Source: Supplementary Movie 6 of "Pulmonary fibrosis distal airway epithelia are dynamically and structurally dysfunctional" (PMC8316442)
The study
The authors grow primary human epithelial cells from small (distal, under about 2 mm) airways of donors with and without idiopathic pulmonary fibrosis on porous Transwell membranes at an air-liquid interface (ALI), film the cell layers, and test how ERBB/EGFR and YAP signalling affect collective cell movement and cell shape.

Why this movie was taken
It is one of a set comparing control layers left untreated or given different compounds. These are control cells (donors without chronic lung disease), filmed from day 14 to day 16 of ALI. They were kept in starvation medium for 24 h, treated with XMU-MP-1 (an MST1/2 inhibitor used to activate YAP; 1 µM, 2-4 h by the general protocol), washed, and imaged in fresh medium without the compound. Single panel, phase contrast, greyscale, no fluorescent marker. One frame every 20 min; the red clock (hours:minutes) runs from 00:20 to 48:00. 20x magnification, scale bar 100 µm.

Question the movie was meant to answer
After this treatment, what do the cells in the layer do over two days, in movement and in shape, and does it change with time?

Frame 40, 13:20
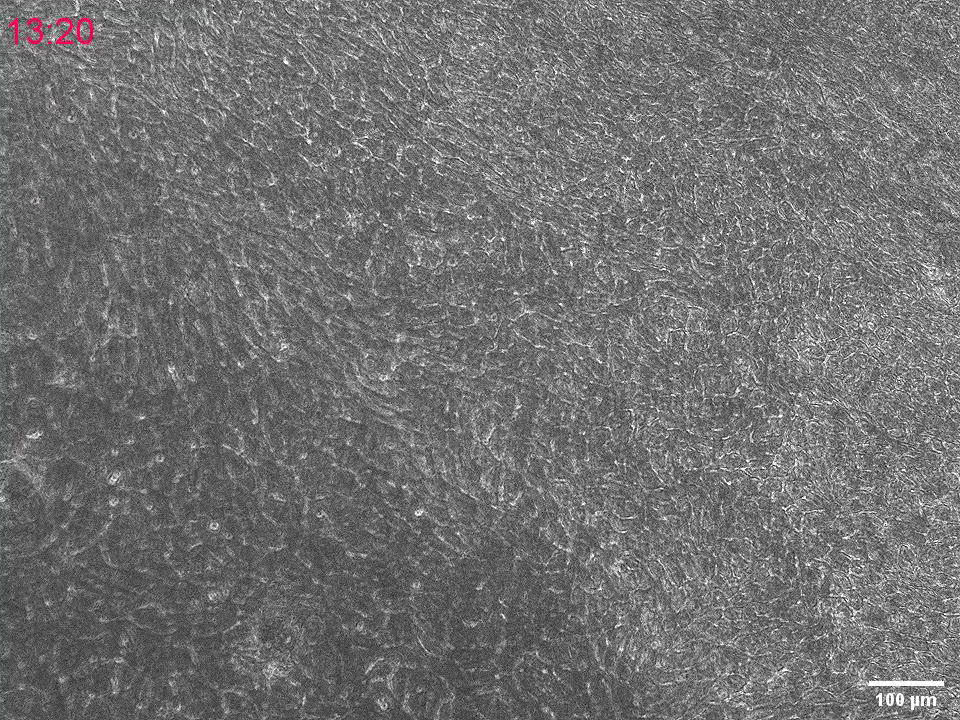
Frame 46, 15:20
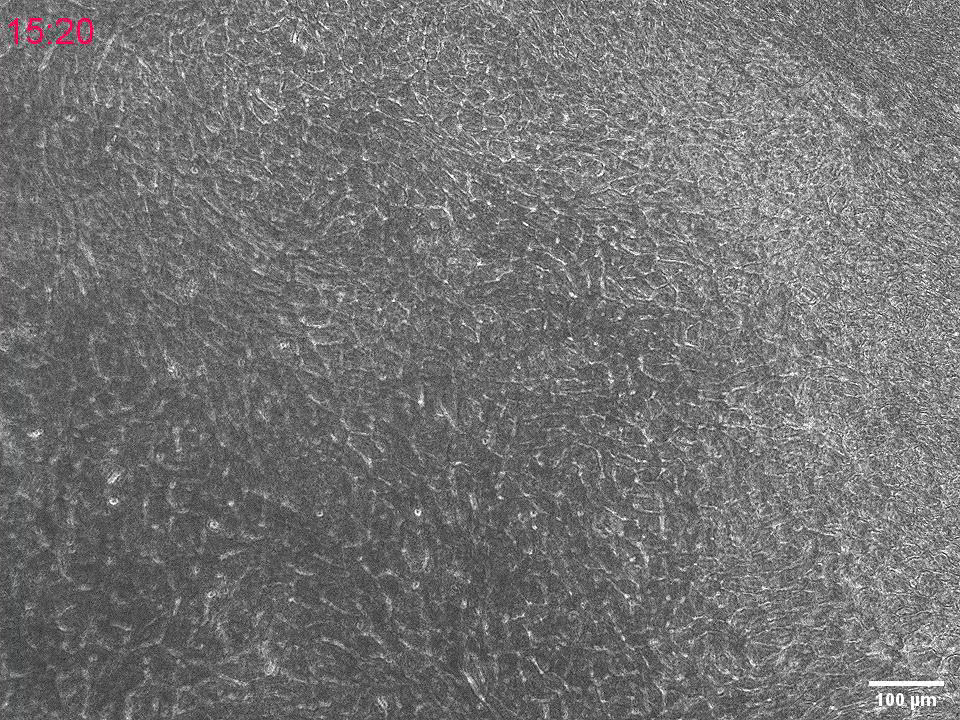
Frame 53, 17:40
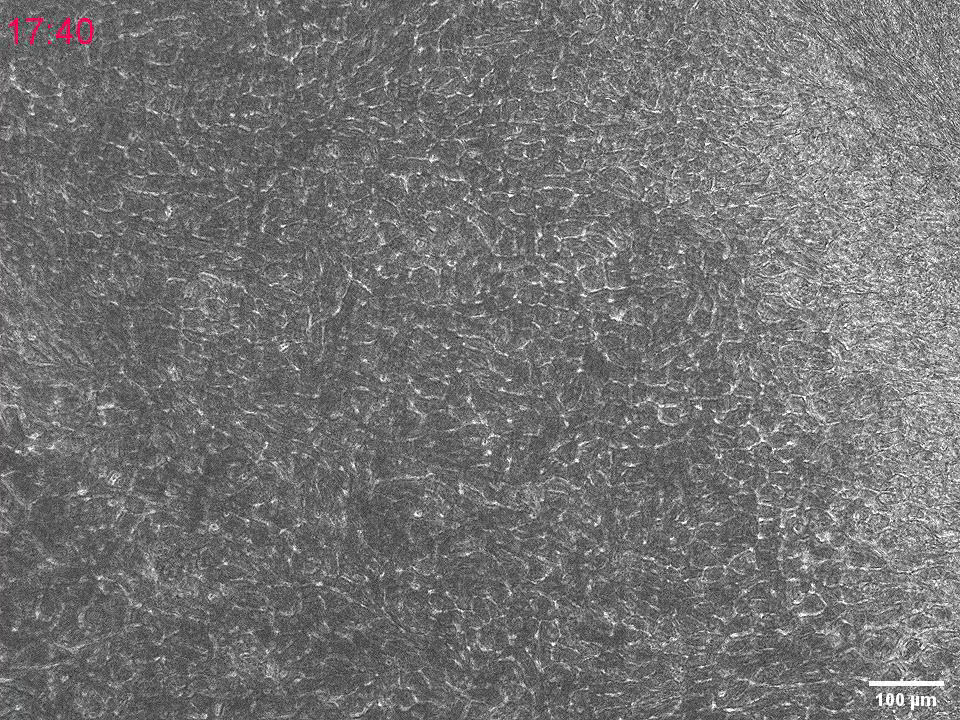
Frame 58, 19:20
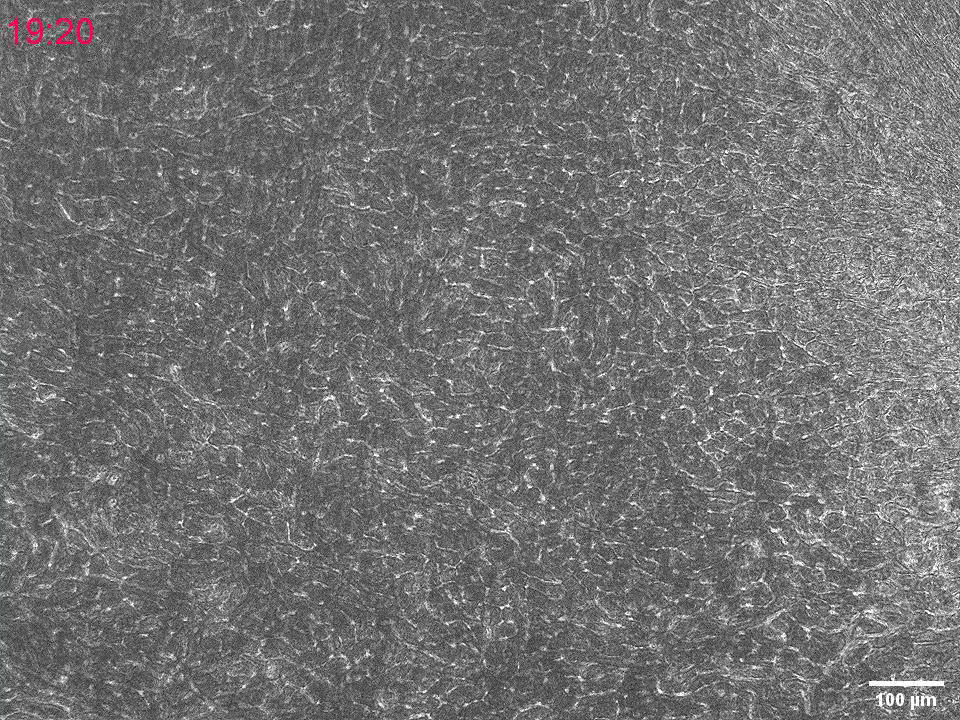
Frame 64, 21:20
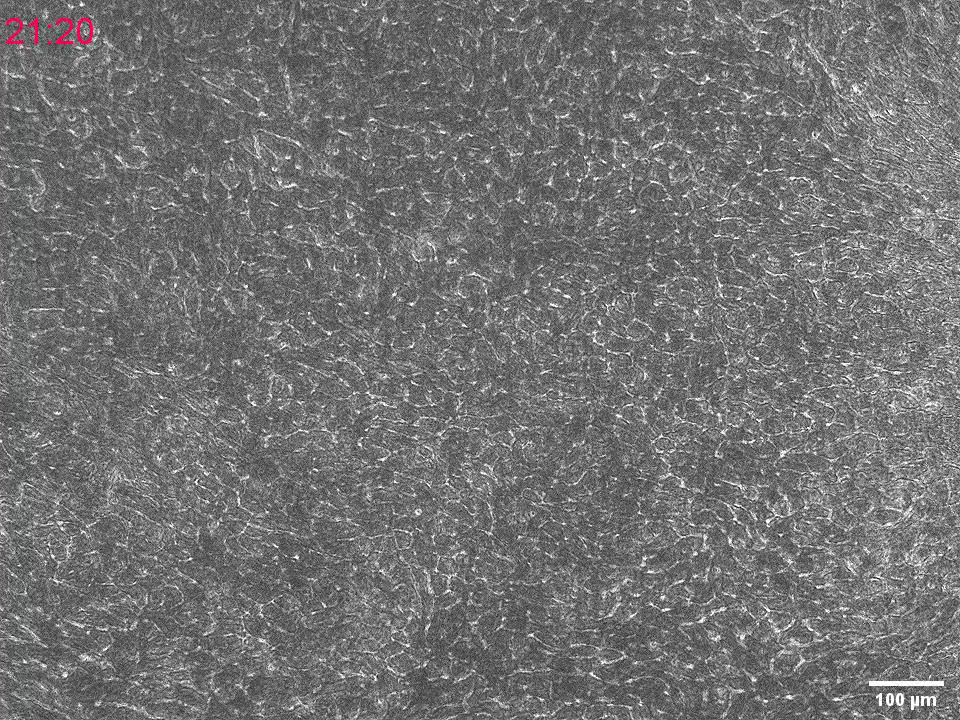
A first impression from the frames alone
A reversal and an apparent thinning front cross the gapless sheet against the direction the cells move. Seen: from about 12:00 the flow turns around, starting at the outer edge. A curved boundary between well-separated outlines and fine bright texture advances toward the dense side, while the cells behind it retreat from that side at about 45-50 µm per hour. The boundary therefore passes through the cells and is not carried by them. My notes recorded area growth where cells part. Inference: this looks like a rarefaction wave in which each row is pulled and flattened by the row ahead, then starts to move. Known: mechanical waves are described in spreading or confined epithelial layers. Here there is no visible free edge, and the reversal comes half a day after the drug was removed. A drifting focal plane or apical liquid film could mimic the texture part, but not the velocity reversal.

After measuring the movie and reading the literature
Stretching wave crosses a gapless airway cell sheet
In 2 of 3 moving lung-airway cell layers filmed, a band of stretching crossed the field in order while the flow turned round, so that the cells behind it moved the opposite way; no free edge was in view and the cause is untested.

Whether the layer really becomes thinner cannot be tested here: there are no nuclei, heights or forces. One check also came out against the simple picture. Across 232 followed patches, total area change did not predict total texture change (r=-0.04). The texture boundary is therefore only partly explained by strain.

The movement itself is real. A control airway layer, briefly given a YAP-activating drug, first flows right as a sheet. Tissue at the left image border turns at about 11.5 h and tissue at the right border at about 15 h. Between them passes a band of expansion, at 184-204 µm/h depending on the time window, while the cells behind it move the other way at about 28-42 µm/h. These speeds use the drawn scale bar; the pixel size in Methods would divide them all by 1.84.

Is the ordering more than chance? An automatic search found five expansion events in three moving layers. Three travel in order (R2 0.68-0.82), rarely matched by surrogates without a preferred direction (under 1% of surrogate events above 0.63). Only two of the five show reversal with cells moving against the front: this one and one in the AREG-treated layer. One moves with the cells; two, including the only one in IPF cells, have no resolved direction. Jammed layers show no sustained flow.

Moment by moment, texture coarsens where tissue is expanding (r=0.55 with frame means removed, mirrored controls near zero), with no lead of one over the other. Area grew by more than 1.2-fold in 161 of 232 patches and shrank in 44. Fixed spots argue against large focus or stage shifts, though few lie on the right. They had also caused a false stall in my first flow maps, corrected in a check. Focus or film may still contribute to the look of the boundary.

A travelling expansion pulse is the best description (0.75). A passing swirl may contribute, because rotation is as strong as expansion. That each row is pulled by the next, and what starts the turn, are untested; an edge may lie outside the field.

The source figures opened show speed and shape, not a moving front. Backward waves are known in spreading MDCK strips and edge-free restimulated flow in keratinocytes. What remains new is an expansion pulse with large local strain in two mature airway layers: a new case of a known kind, seen in one movie each.

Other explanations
(a) Focus drift or apical liquid film: under 0.05 for the flow event, about 0.3 for a share of the texture and brightness change. For: cumulative texture change does not follow cumulative area change, and texture coarsens almost everywhere (214 of 232); contrast also falls in the first 8 frames. Against: flow reverses; fixed spots keep noisy but usable contrast; instantaneous texture change follows divergence; smoothed brightness varies 3.7-5.6 grey levels in moving and 1.25-1.53 in jammed layers.
(b) Stage motion or tracking artefact: under 0.03. Fixed pattern shifts at most 2 px; reversal time varies across the field; the false stall was removed.
(c) A large swirl passing through the field: about 0.2. For: direction turns right, up, left, down, and rms curl (0.070 per h) is close to rms divergence (0.077). Against: a swirl alone need not expand tissue. The small field cannot separate the two.
(d) Apparent divergence from cells moving in or out of the imaged plane of a pseudostratified layer: about 0.1, not excluded.
(e) A density gradient merely carried along: about 0.03; the boundary moves right while cells behind it move left.

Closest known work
Nearest opened: PMC5990758 (Tlili 2018, passages). MDCK strips with a free front: velocity and density waves travel backward against cell motion, seen as reversals in the moving frame, explained by front cells pulling followers. Left as new: mature human airway layers, no edge in view, and median local area change of 1.33 (from flow) against density swings of 1-2%. It also describes Serra-Picamal's backward waves, and radial oscillation and rotation reversals in confluent discs (originals not opened).
PMC6131553 (Lång 2018, opened in passages): starved confluent keratinocytes restimulated by serum or EGF flow over millimetres without wounds. Similar setting; no travelling expansion front in the passages read ('wave-like' there refers to integrin patterns).
PMC9371707 (opened in passages): tension burst and large deformations on exit from quiescence; cites Peyret 2019 on sustained oscillations of epithelial sheets (not opened). No front in passages read.
Not opened, abstracts only: PMC10156599 (large density fluctuations in unjamming); PMC7542457 and PMC7026004 (airway unjamming); PMC8548211 (EGFR ligands and ERK waves).

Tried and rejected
Raw block matching: locked onto fixed spots, replaced in a check. Fixed-spot visibility as a thickness gauge: too noisy. Front speed from texture half-rise: no usable fit, r=0.25. Divergence leading texture: lag peak 0. Six hand-picked parcels (five at 1.27-1.72, one dipping to 0.79): replaced by the full grid. Hand-chosen event windows (7 windows: main 0.43 and 0.63, AREG 22-34 h 0.82, AREG 6-13 h 0.81 on only 35 of 130 points and travelling with the cells; three unresolved at 0.20, 0.12, 0.03): replaced by automatic windows with a surrogate test. Cumulative area against cumulative texture: no correlation. Apparent strong compression in the top left of the main movie at 10-14 h lies where vectors near the clock are erratic; not interpreted, and top rows were left out of the row averages but not out of the plane fits. Cell counting was not attempted: outlines are incomplete.

